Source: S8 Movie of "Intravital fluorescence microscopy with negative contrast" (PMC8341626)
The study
The authors fill the fluid between cells with a cell-impermeable fluorescent tracer in living, anaesthetised mice, so that unlabelled cells in bone marrow and lymph node can be seen by two-photon microscopy as outlines (negative contrast).

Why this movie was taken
It is one of two lymph node time lapses used as examples of cell dynamics viewed this way; this one is near B cell regions, the other (S7) near the subcapsular sinus. The exposed popliteal node of a mouse (C57BL/6 wild type according to the methods) is imaged after tracer injection into the footpad; the tracer drains to the node through lymphatic vessels. The caption does not say whether it is Evans blue or 70 kDa FITC-dextran. Single grayscale panel. The display appears inverted, as in the paper's figures: tracer-filled space dark, unlabelled cells bright; the caption does not state this. One frame per minute, 30 frames, 30 min in total. Field 390 x 186 µm; no clock or scale bar visible.

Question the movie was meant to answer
Do the cells near the B cell regions move over this period, and how much?

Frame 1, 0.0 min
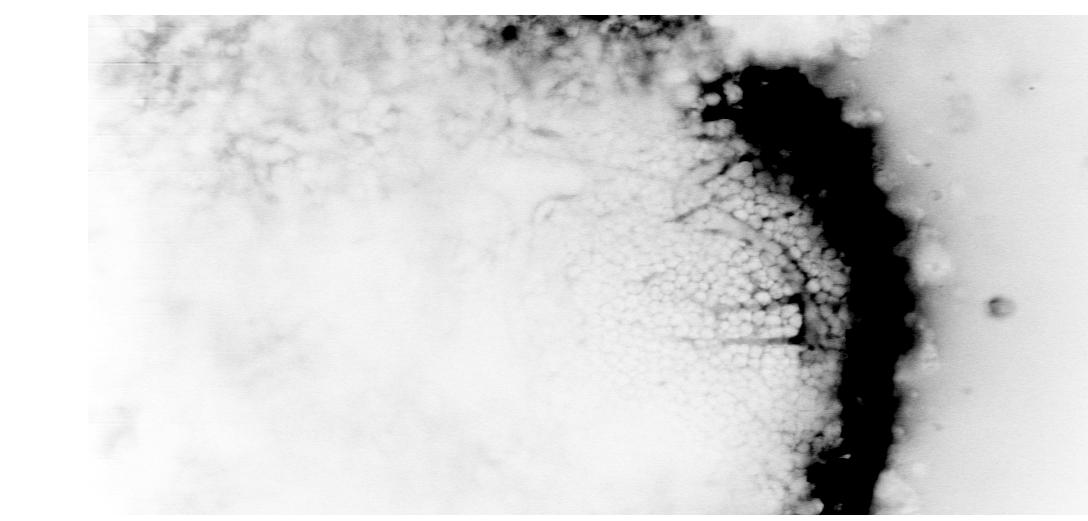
Lymph draining from the footpad has carried the tracer into the popliteal node, and it fills what is probably the subcapsular sinus, a continuous dark channel about 25 µm wide along the node's edge. In lymph nodes generally, afferent lymph enters this sinus beneath the capsule. Macrophages and lymphatic endothelium on its floor control what passes inward, and fine collagen conduits carry small solutes into the follicles.

Under the sinus, tightly packed round cells some 5-6 µm across exclude the tracer, each outlined by a thin film of labelled fluid. Their size and position suit follicular B lymphocytes, though nothing here marks lineage. Darker, branching lines run from the sinus between them and may be conduits or wider clefts. A few rounded cells indent or sit within the sinus at its upper end.

The outlines fade inward, so the tracer probably reaches the deeper parenchyma poorly, although scattering would look similar. The close-up lies in this deep region, where patchy tracer outlines few individual cells.

In other studies follicular B cells crawl at roughly 6 µm/min, about one cell diameter per frame. The movie therefore tests whether these unlabelled neighbours exchange places; a single frame cannot yet show motility.

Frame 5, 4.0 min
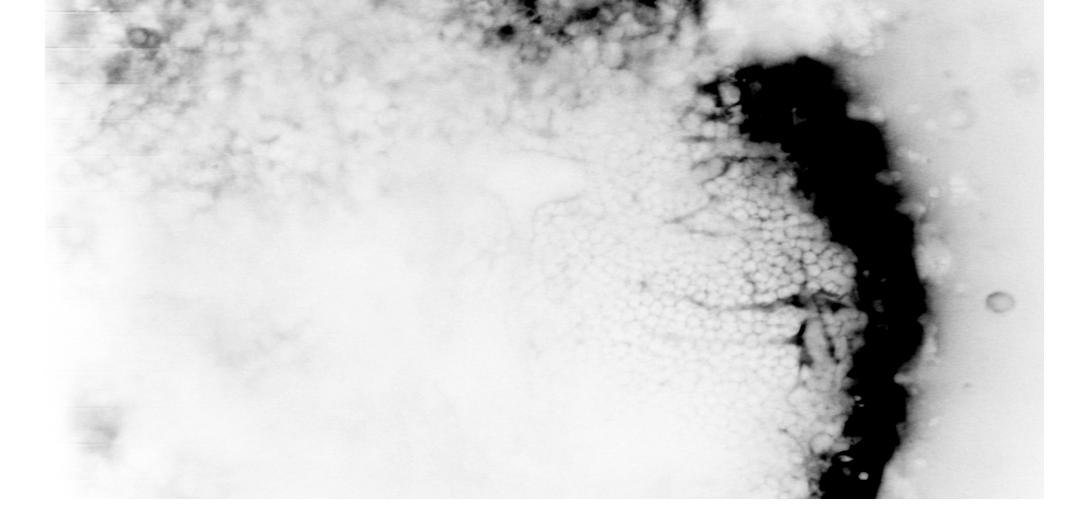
For the first three minutes the lymphocyte-like cells under the sinus mostly hold their places. The row beside the tracer-filled cleft and the cells at the sinus's upper end keep recognisable neighbours, with only small changes along the sinus floor. Many cells crawling persistently at 6 µm/min would have broken up this pattern, so these cells are probably confined or slow here, although cells leaving the plane would be hard to follow.

At 4 min the whole arrangement changes at once, and the object outside the capsule sharpens to a ring too. The node has probably shifted in depth, so this is a new section, not mass migration.

The new section shows tracer running inward from the sinus in a straighter track, beside elongated, tracer-free profiles that may be stromal strands or cells. These gaps, several micrometres wide, favour clefts or sinus extensions over single fine conduits. Deeper in, a smooth tracer-free profile is clearer, possibly a blood vessel.

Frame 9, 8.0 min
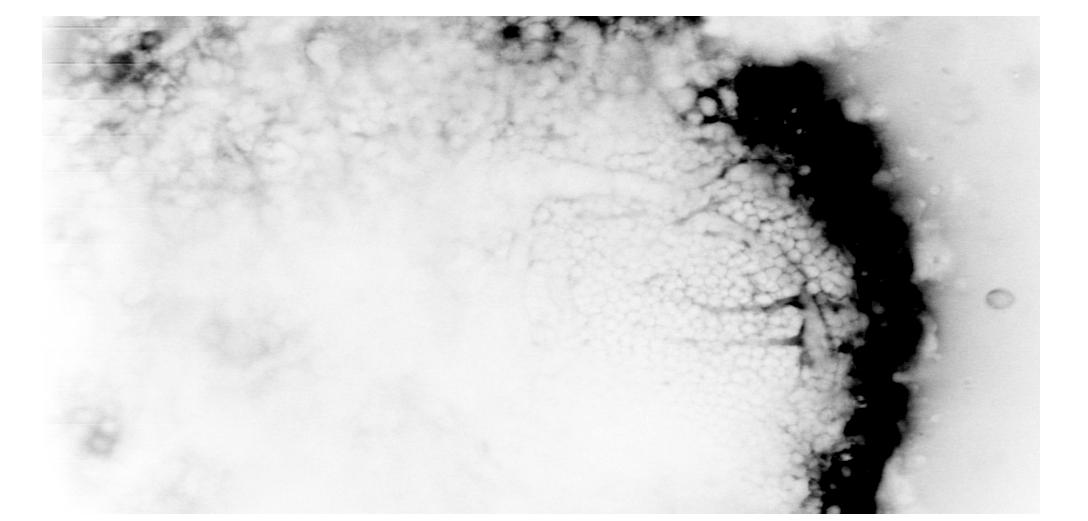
The lymphocyte-like cells under the sinus still show no clear mass migration. Their pattern changes from minute to minute but recurs, with 7 min closely resembling 4 min and 8 min resembling 6 min. Crawling cells would not rebuild an earlier mosaic, so the node is probably moving up and down through the optical plane, perhaps with breathing or muscle tension. My earlier note treated the 4 min change as a single shift, but the depth wanders repeatedly.

Cells inside the sinus follow the same rule. Rounded and ragged profiles, one about 8 µm across, are clear at 7 min at sites where only faint traces showed at 4 min, and they are largely lost at 8 min. Free cells would drift with lymph, so these are more likely anchored, perhaps sinus macrophages or lymphocytes on strands crossing the lumen.

The smooth tracer-free profile deeper in is blunt at 4 and 7 min but extends toward the sinus at 6 and 8 min, which fits a vessel or other long tract cut at different depths. Slow crawling within the packed cells remains possible.

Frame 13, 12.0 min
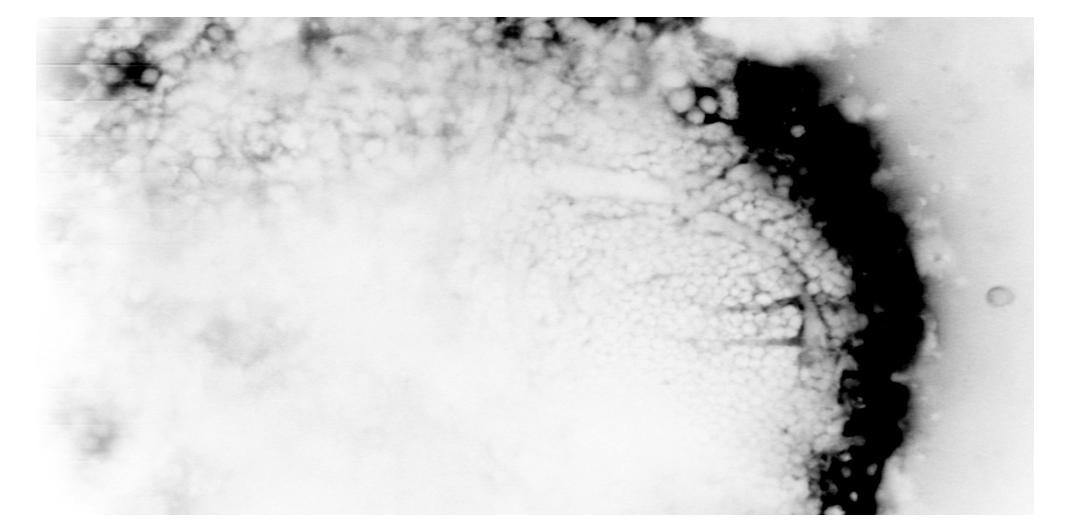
The lymphocyte-like cells under the sinus hold their arrangement closely from 8 to 12 min, the steadiest stretch so far, which gives a better test of motility. Near the tracer-filled clefts, individual outlines shift by only about 0.4 µm or less between 8 and 11 min, so crawling at one cell diameter per minute is absent among the cells followed here.

The section changes little at 12 min: the deep tract keeps its extended form, and rounded cells up to about 9 µm across at the sinus's upper end keep their places. A small lumen profile nearby also grows clearer at one fixed spot, as expected of an attached cell. Farther along the sinus, a rounded profile brightens near the outer wall by 11 min and another appears at 12 min, while their neighbours stay put. Some lumen cells may therefore be moving individually, although entry from another depth would look similar.

Deep in the node, a tracer pool gains sharply outlined cells about 7 µm across, one from 10 min and others by 12 min. Because the packed layer stays in the same section, cells moving into the pool are possible, as is a small local change in depth. A nearby three-way cell junction persists from 9 to 12 min, so some deep neighbours also stay together. The pool may be another lymphatic sinus, which would explain strong tracer so far from the edge.

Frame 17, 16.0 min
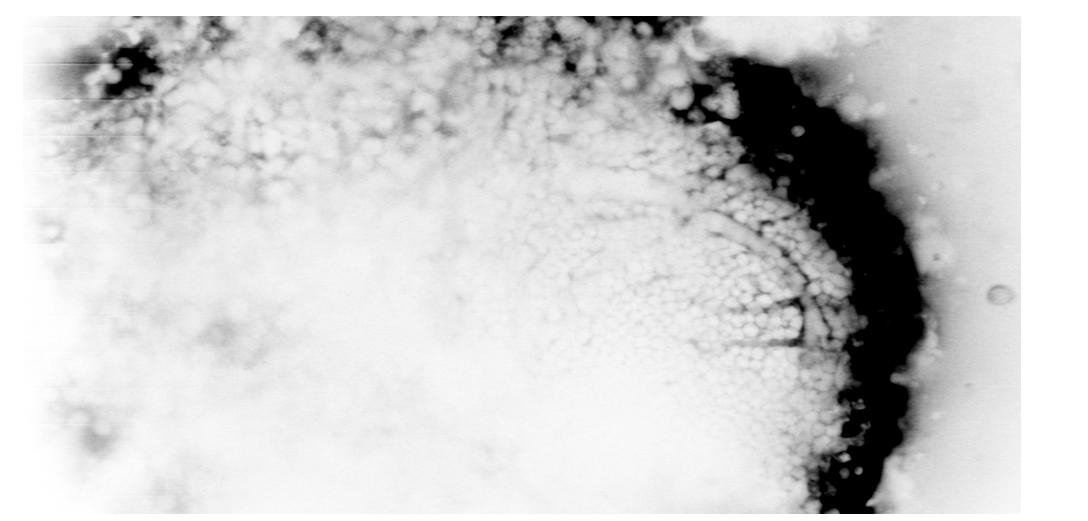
The lymphocyte-like cells beneath the sinus still keep their neighbours. From 12 to 16 min their mosaic is nearly unchanged apart from a brief departure at 13 min, probably another depth shift. Four minutes at 6 µm/min would carry a steadily crawling B cell several diameters, so persistent migration is not apparent in this outer layer.

Inside the sinus, cells behave individually. A round cell about 5 µm across stays at one spot in the lumen throughout, supporting attachment over free drift, and two more keep their places near the floor farther along. Beside those two, a small profile near the outer wall changes place each minute, touching the wall at 14 min and lying free in the lumen by 16 min. If it is one cell, it is moving by several micrometres per minute past stationary neighbours.

The cluster at the sinus's upper end is also less settled. One rounded cell shrinks in profile at 15 min, and by 16 min it abuts a broader, ragged cell profile. The packed layer hardly changes over that minute, so a shift of the whole section explains this poorly. Local crawling or contact is plausible, although a slight tilt cannot be excluded. The smooth profile beside the tracer-filled cleft becomes a clear, curved strand, fitting a small vessel or stromal cord.

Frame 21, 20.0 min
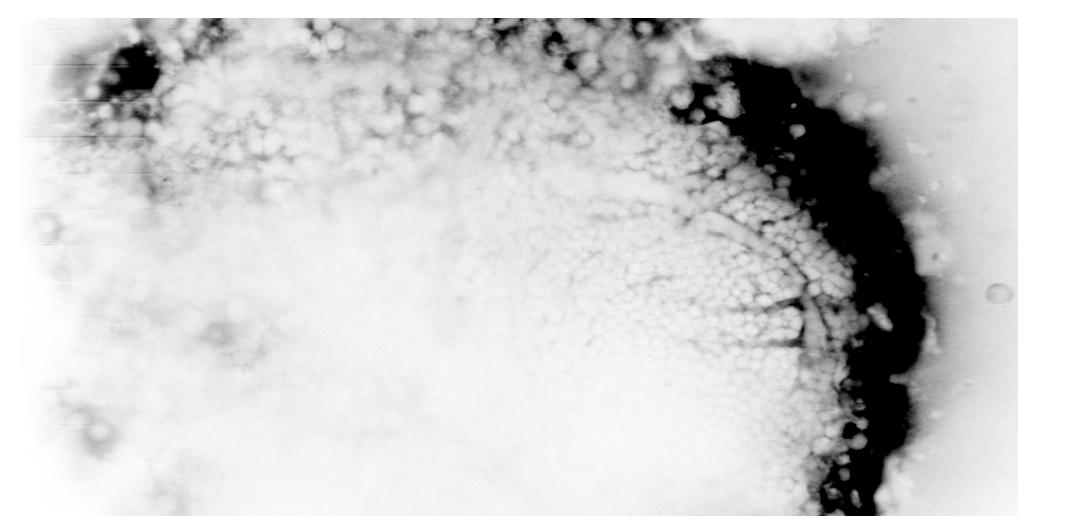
A leukocyte now appears to cross the sinus while the lymphocyte-like cells beneath it stay packed. At 17 min two separate profiles are present: a faint round cell near the sinus floor, where fainter traces lay in earlier minutes, and a ragged one at the outer wall. By 18 min an elongated cell about 10 µm long lies in mid-lumen, some 10 µm from the wall profile and pointing toward the round one. At 19 and 20 min it lies against and partly over the round cell, its centre advancing only a few micrometres more. The combined profile, about 20 µm long at 18 min, shortens because the two cells come together.

If the ragged and elongated profiles are one cell, it crossed at about 10 µm/min and slowed on contact, fitting an amoeboid leukocyte. Entry from another depth could contribute. Collagen-rich strands span this sinus in other work, about 16 µm apart, and transferred T cells crawl on its floor at about 12 µm/min (PMC7048855), so both route and speed are plausible.

Farther along, a rounded cell holds its place at the floor, while another lumen profile changes shape and site before vanishing by 20 min.

The nearby mosaic, clefts and strand barely change, so depth drift alone explains this poorly. The follicle-side cells still show no sustained migration.

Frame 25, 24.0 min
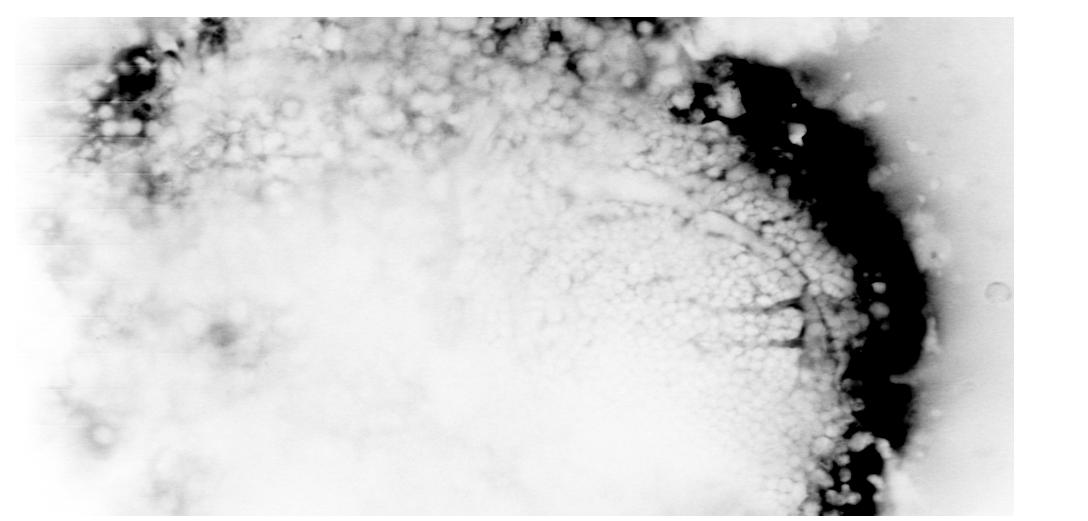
Leukocytes are now moving within the sinus while the lymphocyte-like cells beneath it keep their neighbours. The elongated cell that had reached the round floor cell is gone from the section by 21 min, leaving the round cell, about 7 µm across, exactly where it was. It stays there through 24 min, so it is probably attached.

A smaller profile appears at the outer wall at 21 min and lies progressively closer to the floor at 22, 23 and 24 min, ending about 8 µm from that round cell. If it is one cell, it covered about 14 µm at roughly 5 µm/min, plausible for a leukocyte crawling across strands or other surfaces; its ragged, divided shape at 23 min makes identity uncertain. Its direction, across the channel rather than along it, argues against simple drift with lymph. Farther along, extra cells gather beside the floor-attached cell and form a bridge toward the outer wall by 24 min.

A projection from the outer wall stays put, so the whole section has not shifted. In the deep pool, further cell profiles appear at 24 min. The packed layer and a row of round cells beside the pool hardly change, so cells moving through it are possible, although a local depth change could contribute.

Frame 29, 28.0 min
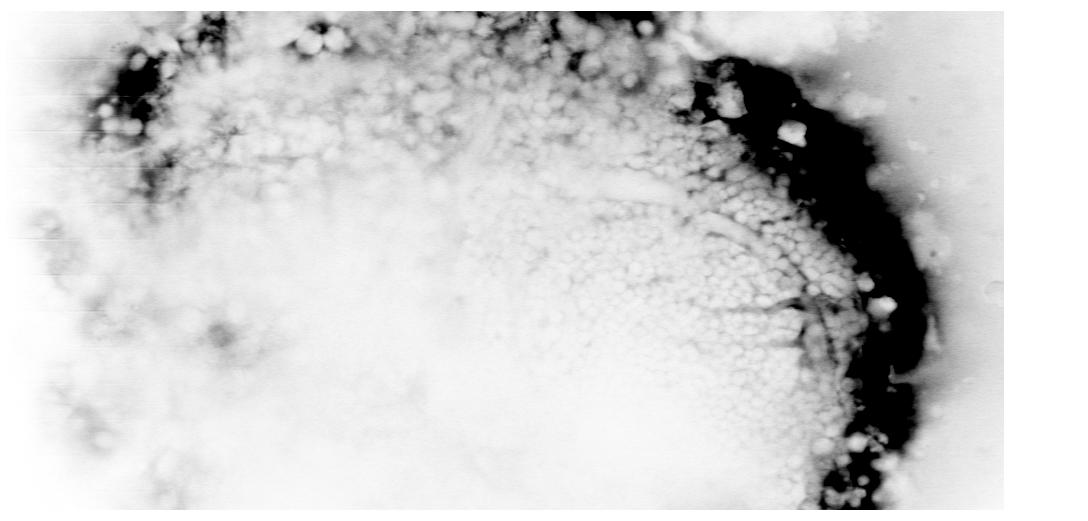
Leukocyte traffic across the sinus continues, while the lymphocyte-like cells beneath it still show no migration. The cell crossing from the outer wall slows as it nears the floor, reaches it by about 26 min and is still parked there at 28 min. Slowing and stopping at the floor fit active crawling followed by attachment. The round floor cell beside it also holds its place.

At 26 min a ragged profile appears at the outer wall, close to where one lay at 17 min. At 27 min an irregular cell about 9 µm long lies in mid-lumen, and at 28 min a bright body lies on the round floor cell. If this is one cell, it moved roughly 8-9 µm per minute, within the range for leukocytes in this sinus (PMC7048855). It repeats the earlier diagonal route to the same floor cell, perhaps along a strand, though entry from another depth could mimic part of it.

Farther along, the cellular bridge opens by 25 min, so that contact was transient, though small profiles later lie in the gap. Nearer the upper end, a lumen cell stays put as its profile widens, through spreading or a slow depth change.

Deep in the node, cells break up the tracer pool at 25 min and it recovers by 26 min. A nearby pair of round cells and the packed layer stay nearly unchanged at 25 min, so passing cells are possible, although a small depth shift may contribute to the recovery.

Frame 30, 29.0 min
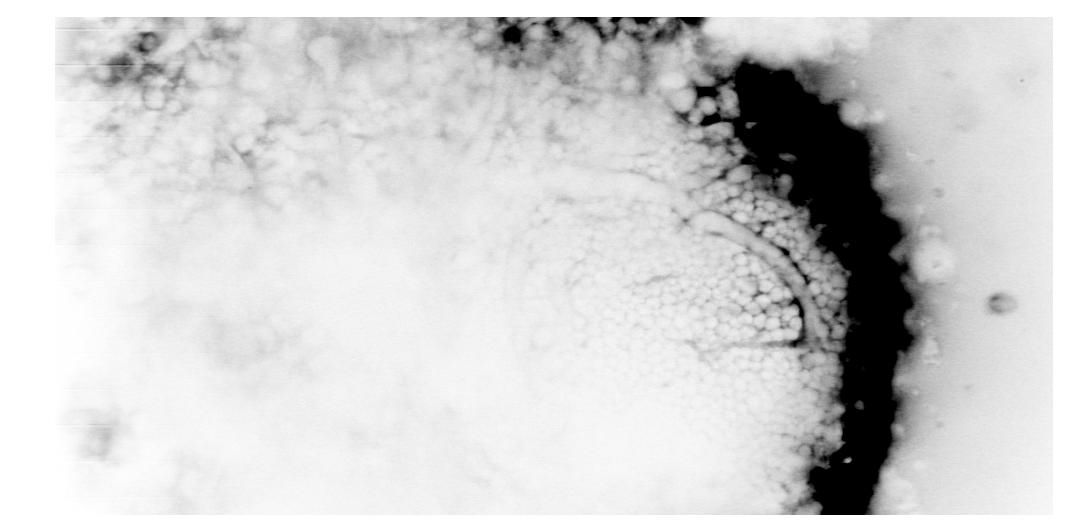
The node has probably moved back close to its depth of the first minutes, so the loss of the sinus cells is not a burst of migration. The floor-attached cells, the irregular one among them and the cell higher in the lumen all disappear within one minute. So does the fixed outer-wall projection, while the deep tracer pool fades. The earlier wall-to-floor crossings took place while the packed layer stayed in nearly the same section, so this later shift does not undo them.

The return gives the best test of the packed layer. Near the clefts, the lymphocyte-like cells form almost the same mosaic as at 3 min, with individual outlines displaced by only about 0.5 µm after 26 min. B cells labelled and transferred into popliteal follicles in other work average about 8 µm/min (PMC9627044), so this stillness is unusual for them. It could reflect a resting or confined layer, another cell type, or slowing in an exposed node.

The smooth strand is cut lengthwise more clearly than before. It is about 6-7 µm wide and runs for some 60 µm beside tracer-filled clefts, favouring a capillary or stromal cord over a single cell.

Over the movie, some sinus leukocytes probably move, whereas most follicle-side cells near the clefts stay in place. Farther in, the outlines are too faint to exclude slow individual crawling.

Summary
Tracer carried in footpad lymph fills a channel along the node's edge, probably the subcapsular sinus. It also enters thin films and wider clefts between the tightly packed, unlabelled cells below, probably follicular B lymphocytes. The sinus stays filled throughout, while the packed layer remains cohesive.

Tissue movement through the optical plane dominates the first 8 min: cell patterns vanish and recur, as at 4 and 7 min and at 6 and 8 min. From 8 to 28 min the section is much steadier, apart from a brief shift at 13 min and slower drift, and the packed cells keep their neighbours.

Inside the sinus, stationary and moving cells lie side by side. A round cell about 7 µm across stays at one site near the floor; it is seen at 7 min and continuously from 17 to 28 min. At 17-20 min an elongated cell appears to cross from the outer wall to it. A smaller cell crosses nearby from 21 min and parks at the floor by about 26 min. At 26-28 min a third profile repeats the first route. At 29 min these profiles disappear together as the plane returns near its depth of the first minutes.

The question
For the packed, B-cell-like layer the answer is that most cells near the clefts do not migrate. Their mosaic at 29 min matches that at 3 min, with individual outlines displaced by only about 0.5 µm, and the same holds from 14 to 24 min. Farther in, outlines are fainter, so occasional or slow crawling there remains unresolved. Wild-type B cells transferred into popliteal follicles average about 8 µm/min in other work, with the node held at 36-38 °C (PMC9627044). If these are B cells, they are therefore unusually still. A confined layer, another cell type, or cooling or poor oxygen supply in the exposed node could explain this; the movie reports none of these.

Some sinus cells probably do move, at roughly 8-10 µm/min in the crossings at 17-18 and 26-28 min, and about 5 µm/min at 21-24 min before slowing at the floor. Each estimate assumes that successive profiles are one cell. A single unlabelled plane cannot give population speeds or confirm B cell identity.

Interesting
1. Leukocytes may cross the sinus between its outer wall and floor along strands. Three wall-to-floor sequences appear, two following nearly the same diagonal to the same stationary cell. In other work, collagen-rich strands span this sinus about 16 µm apart (PMC7048855). Confidence is moderate for movement, low for the substrate. Fast z-stacks with CD11c or CD169 reporters, second-harmonic collagen imaging and a lymphatic endothelial label could track the cells and their route.

2. A smooth strand about 6-7 µm wide runs beside tracer-filled clefts, clearest for some 60 µm at 29 min. It may be a capillary or stromal cord with lymph-accessible space alongside; a similar, branching strand appears in the companion lymph node movie, and lymph-filled sleeves surround vessels in mouse nodes (PMC6922347). Confidence is high that it is a continuous structure, low on identity. An intravenous dye of another colour plus CD31 and stromal labels would distinguish these.

3. Far from the edge, tracer surrounds looser, rounded cells, some about 7-9 µm across, especially at 16-28 min. Their pattern changes more than the packed layer's even in steady stretches, so some may move, while a row of round cells stays put. This may be a cortical or medullary sinus, or tissue that tracer enters more easily. Confidence is low, because small depth changes also recut it. LYVE-1 or Prox1 imaging in three dimensions, with tracers of different sizes, could test this.

